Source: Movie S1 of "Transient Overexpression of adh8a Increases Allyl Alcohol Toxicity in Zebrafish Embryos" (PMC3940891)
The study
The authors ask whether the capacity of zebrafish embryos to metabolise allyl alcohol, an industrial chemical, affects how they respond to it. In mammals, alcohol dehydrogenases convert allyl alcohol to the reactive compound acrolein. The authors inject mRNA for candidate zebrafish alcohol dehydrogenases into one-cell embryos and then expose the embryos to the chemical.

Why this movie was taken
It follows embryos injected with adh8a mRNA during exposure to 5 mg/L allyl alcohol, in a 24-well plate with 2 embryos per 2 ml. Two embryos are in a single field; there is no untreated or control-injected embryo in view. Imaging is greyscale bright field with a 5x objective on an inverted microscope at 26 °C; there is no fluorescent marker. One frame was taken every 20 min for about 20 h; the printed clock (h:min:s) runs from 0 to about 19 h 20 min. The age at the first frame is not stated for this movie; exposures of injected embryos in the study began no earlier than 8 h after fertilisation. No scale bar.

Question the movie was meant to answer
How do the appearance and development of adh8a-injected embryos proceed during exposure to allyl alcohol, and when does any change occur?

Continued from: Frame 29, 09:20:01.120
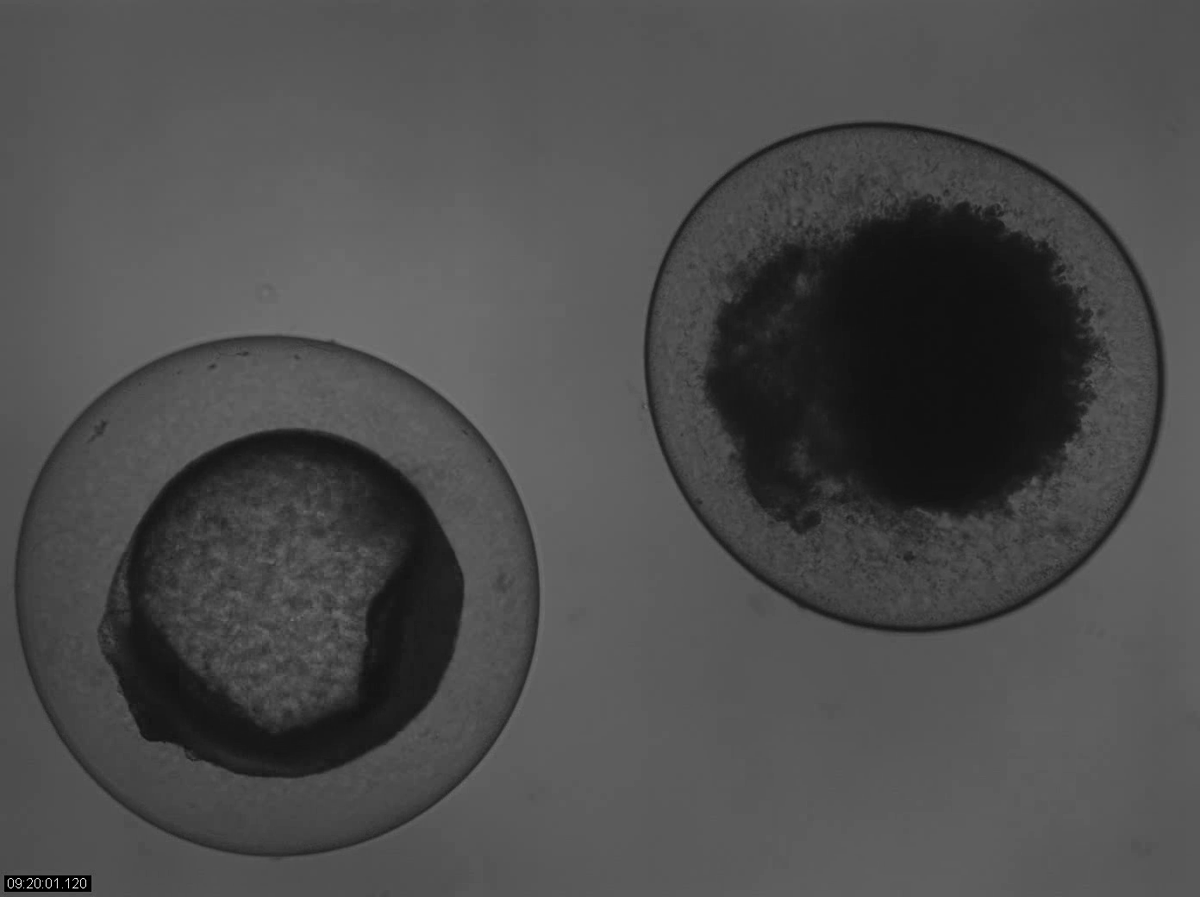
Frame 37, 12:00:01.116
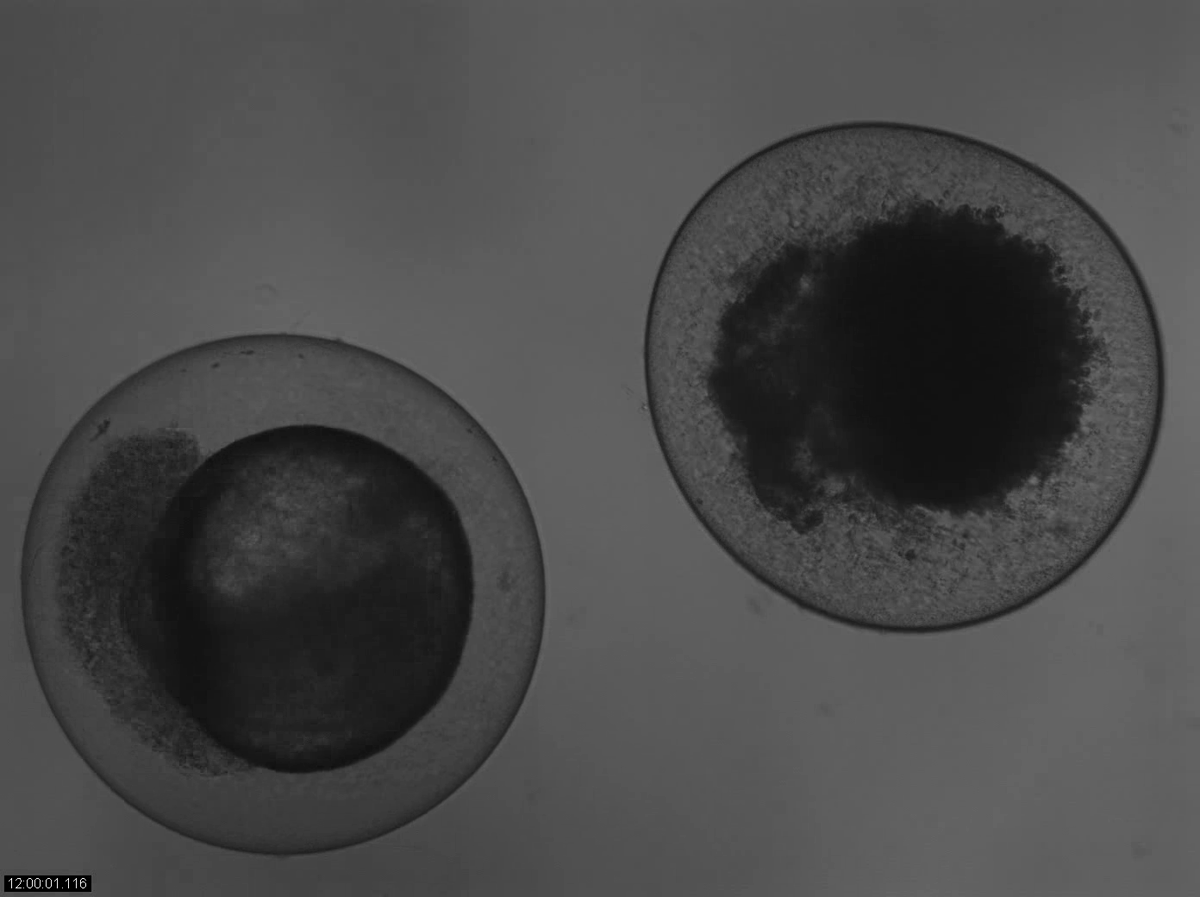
The left embryo is dying by disintegration: its tissue is losing cohesion and shedding into the perivitelline fluid. After changing little until 9 h 40 min, the straight-edged, notched axial mass loses its relief by 10 h 20 min to 10 h 40 min, its lumpy edge smooths, and a diffuse shadow spreads over the yolk face. The tissue may be slackening and slumping, although turning that carries the axis out of focus, or early yolk clouding, could contribute.

Breakdown then becomes fast. No cloud is visible at 11 h, but a patch of loose grains lies beside the presumed head at 11 h 20 min, spreads along that side by 11 h 40 min, and forms a broad crescent by 12 h. It arises where the surface looked lifted earlier, supporting epithelial failure there. The grains are probably detached or lysing cells, since they stay fine and translucent, unlike the neighbour's coagulated yolk; some yolk leakage is not excluded. Loss of adhesion and membrane integrity would fit acrolein injury without proving it.

The yolk remains round and seemingly enclosed, and the body has not shrunk, so here tissue breakdown precedes any obvious yolk collapse. The neighbour's remains are essentially unchanged.

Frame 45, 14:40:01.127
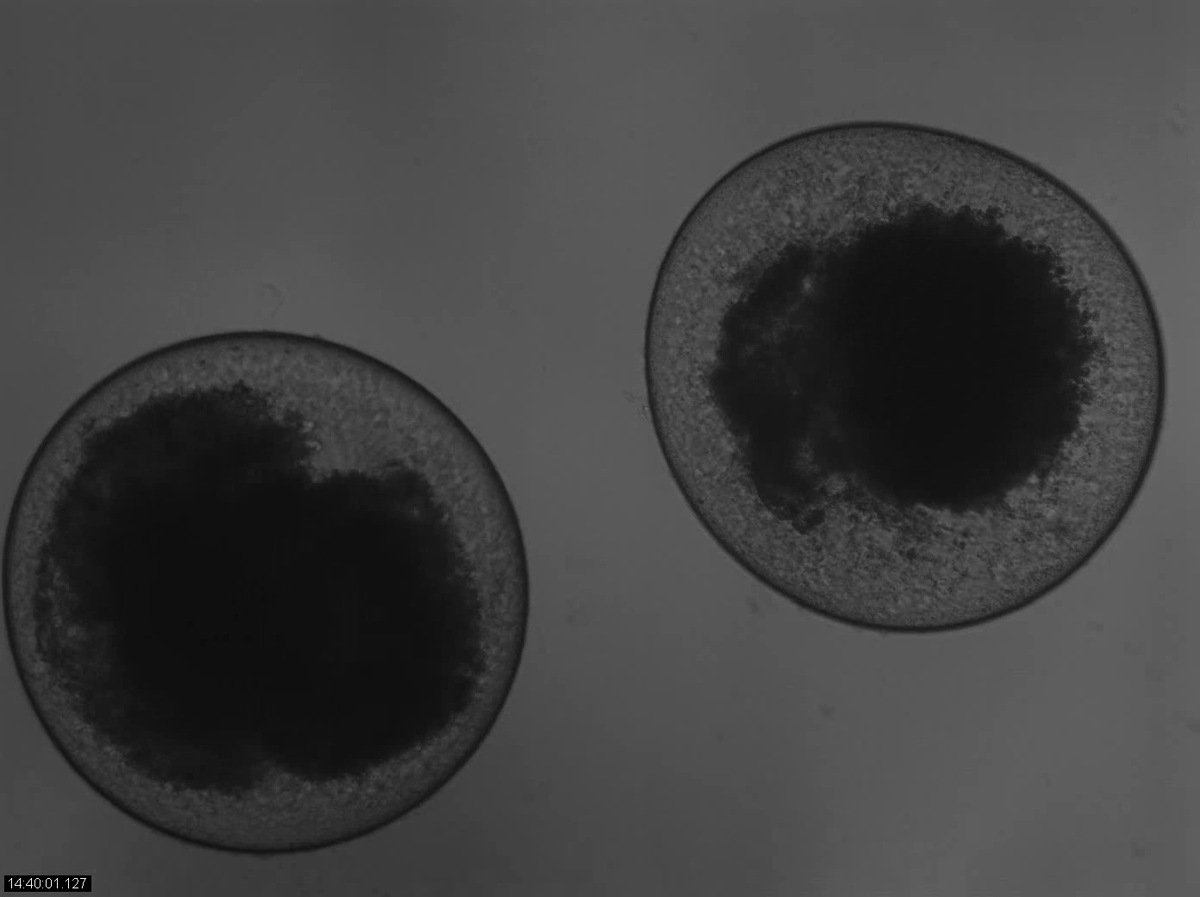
The left embryo's yolk cell has emptied and coagulated, so the embryo is dead; its yolk began to escape about nine hours after its neighbour's ruptured. The crescent beside the presumed head thickens and darkens by 12 h 20 min. By 13 h it is a large opaque mass, while the remaining body has shrunk to a smooth, flat-sided dome, as expected if a yolk cell deflates through a breach on that side. The crescent itself turned opaque, so my earlier reading of it as mainly shed cells now looks doubtful: it probably included leaking yolk that had not yet precipitated.

The still-enclosed part keeps its smooth edge and some translucent yolk but goes on deflating, and by 13 h 40 min its visible width is roughly half of that at 12 h 40 min. Yolk was therefore draining steadily through the breach while the opposite surface held. At 14 h one side of the dome is opaque and ragged, and by 14 h 20 min all of it is, so the remaining surface layer has probably failed and let fluid reach the last yolk. No axis can be distinguished now. Globules and grains fill the perivitelline space, but the chorion holds.

The neighbour's remains are unchanged. Both embryos reach the same end state, this one after it had apparently begun forming an axis.

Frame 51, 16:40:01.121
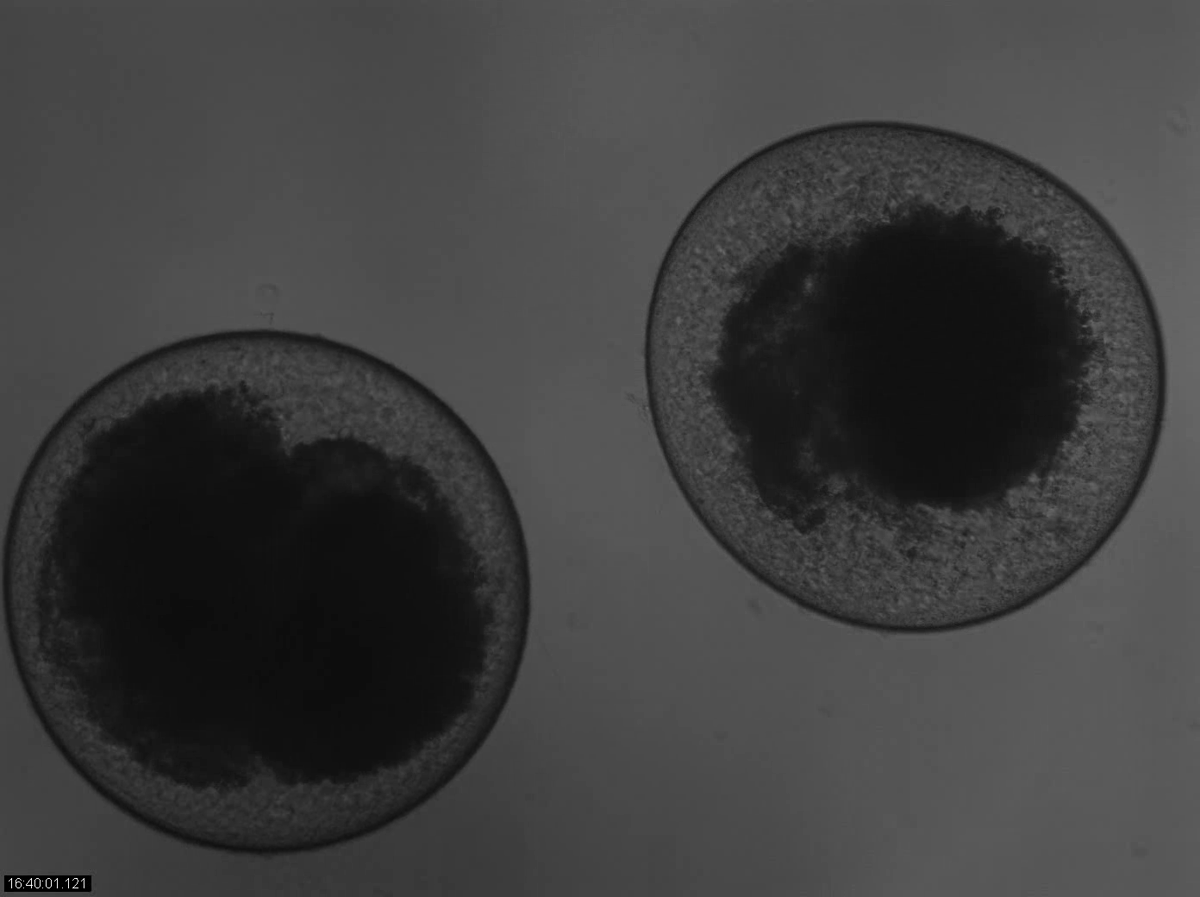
The left embryo is now only finishing its coagulation, a passive process in dead material. Between 14 h 40 min and 15 h 20 min, the part that had stayed enclosed longest bulges into the cleft beside the older yolk mass and forms a rounded, slightly less dense lobe. After that its outline barely changes. The last yolk to be released is probably still precipitating, spreading and taking up fluid. The neighbour's mass also swelled for about an hour after it coagulated and then stopped, which supports a shared physical end-phase. Renewed growth is very unlikely, because the bulge is ragged and opaque and no organised tissue appears.

The neighbour's remains do not visibly change. Both chorions keep their size and hold the suspended grains, so the failure lies in the embryos rather than in their envelopes. These stable remains add nothing about whether Adh8a-made acrolein was the cause; the informative period was the earlier loss of tissue integrity.

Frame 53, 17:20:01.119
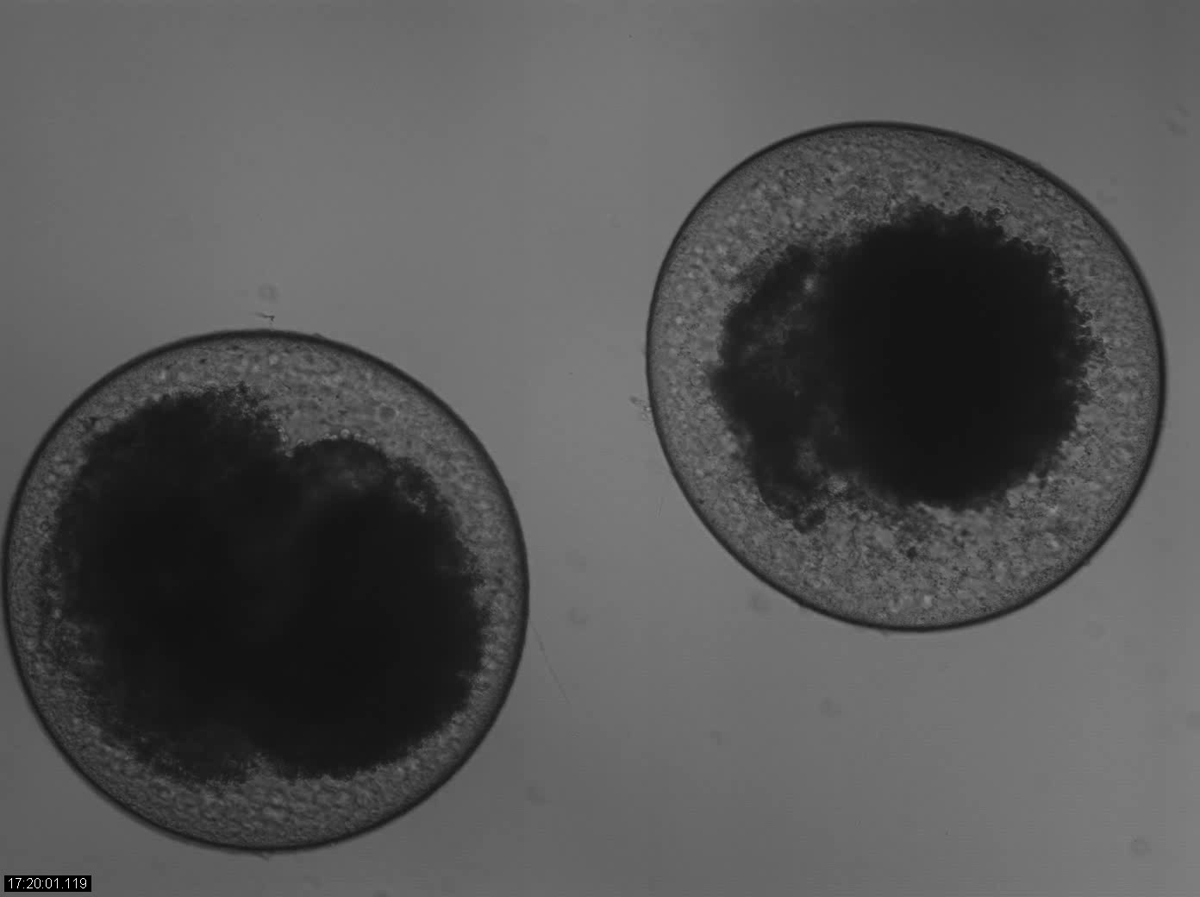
Neither embryo changes visibly: both are dead, and the precipitated yolk has reached a nearly stable state. The left embryo's late-forming lobe keeps its outline and its cleft against the older mass, so the swelling and spreading that followed its final yolk release are essentially over. The right embryo's round mass and looser side fragment also hold the same ragged edges.

The coagulated material looks slightly paler and the grains in the perivitelline fluid stand out more, but the empty background brightens too, in a single step, so this is a change in illumination and not yolk redissolving or fresh cell shedding. The persistence of the clumps suggests that the yolk protein has aggregated largely irreversibly and that any enzymes released by lysed cells are not visibly digesting it on this timescale. Both chorions still retain the debris.

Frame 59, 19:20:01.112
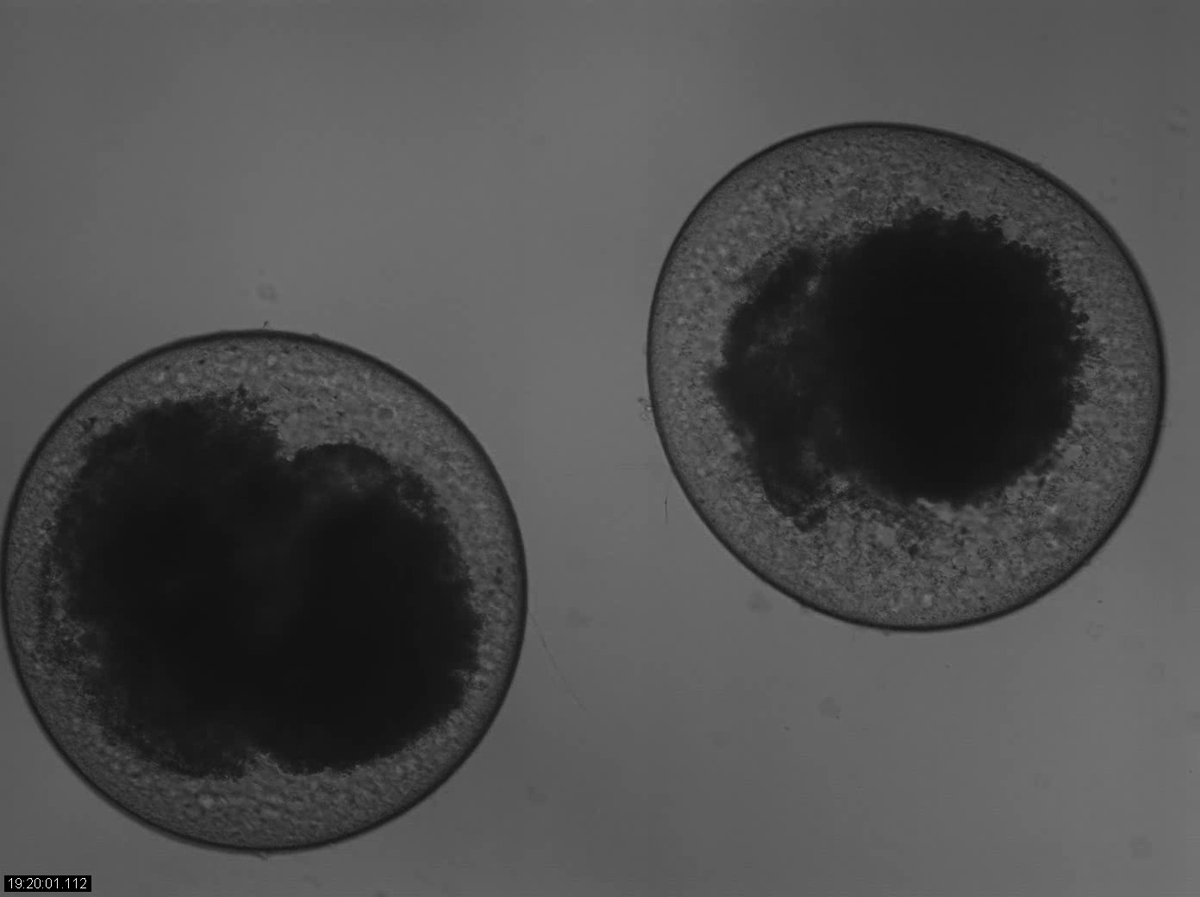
Both embryos remain dead, and the only visible change is a slight tightening of their coagulated yolk. In each chorion the main mass draws in by about 3% in radius over two hours, from more than one side, while the chorion keeps its size. In the right embryo this continues a slow shrinkage that began soon after its mass stopped swelling, at about 5 h 20 min. A protein aggregate that keeps cross-linking and squeezing out fluid would probably behave this way. Settling, slow loss of surface granules or a small focus drift could contribute. This is passive ageing of a precipitate, and no living tissue reappears.

Over the whole exposure, the right embryo failed first, with blastoderm retraction by about 2 h and yolk rupture by 3 h 20 min. The left embryo probably began an axis, deteriorated from about 8 h, shed material from 11 h 20 min and had fully coagulated by 14 h 20 min. Acrolein made by Adh8a could explain both deaths, but attributing them to it requires control-injected and unexposed embryos.

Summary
Each embryo began as a blastoderm sheet spreading over one large yolk cell, probably in gastrulation. Survival depends on the sheet holding together, staying anchored to the yolk and keeping the yolk enclosed.

In the right embryo, the blastoderm let go first. It covered the visible face at about 1 h, drew back into a cap by 2 h and pinched the yolk at about 2 h 40 min to 3 h. The yolk cell ruptured by 3 h 20 min and had coagulated by 4 h.

The left embryo stayed closed, turned in its chorion and probably showed a short body axis by about 6 h 20 min. The axial tissue lost its shape from about 7 h 40 min, and its surface became lumpy by 8 h 40 min. Grains appeared in the perivitelline fluid at 11 h 20 min, and an opaque yolk mass had formed by 13 h. The yolk cell deflated steadily from about 12 h 40 min, and coagulation was complete by 14 h 20 min.

Afterwards the precipitated yolk only spread, then tightened slowly. Both chorions held, so the embryos failed and their envelopes did not.

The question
Both adh8a-injected embryos died during exposure, by different routes and at different times. One stopped developing with visible blastoderm retraction by 2 h and yolk rupture by 3 h 20 min (see 3 h and 4 h). The other probably began an axis, was deteriorating by about 8 h 20 min (see 9 h 20 min) and was coagulated by 14 h 20 min (see 14 h 40 min).

The movie answers clearly that both embryos died, and gives visible failure times to within a few frames, but it answers "how development proceeds" only partly, because viewing angle obscures stage and axis. It cannot show that Adh8a or acrolein caused death: there is no control embryo, enzyme readout or known starting age, and only two embryos.

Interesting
1. The right blastoderm recoiled and pinched the yolk before rupture, much as embryos do when the margin constricts too early (PMC2652113) or yolk-cell endocytosis is blocked (PMC8585776). The retraction is clear; a shared mechanism is a guess. Image actin, myosin and the yolk syncytial layer, and test whether mild myosin inhibition or a thiol donor such as N-acetylcysteine delays it.

2. Final coagulation came about ten hours apart under the same exposure. Unequal mRNA dose, embryo quality or stage could explain this, and substances released by the first embryo might have affected the second. The delay is certain; its cause is unknown. Co-inject a fluorescent tracer, house embryos singly and relate Adh8a activity to time of death.

3. The left embryo's surface lifted near the presumed head, and breakdown later began there. This may mark a locally sensitive epithelium or uneven enzyme distribution. I am moderately sure of the site but not of its identity. Use enveloping-layer and cell-death reporters in oriented embryos, with control-injected siblings.

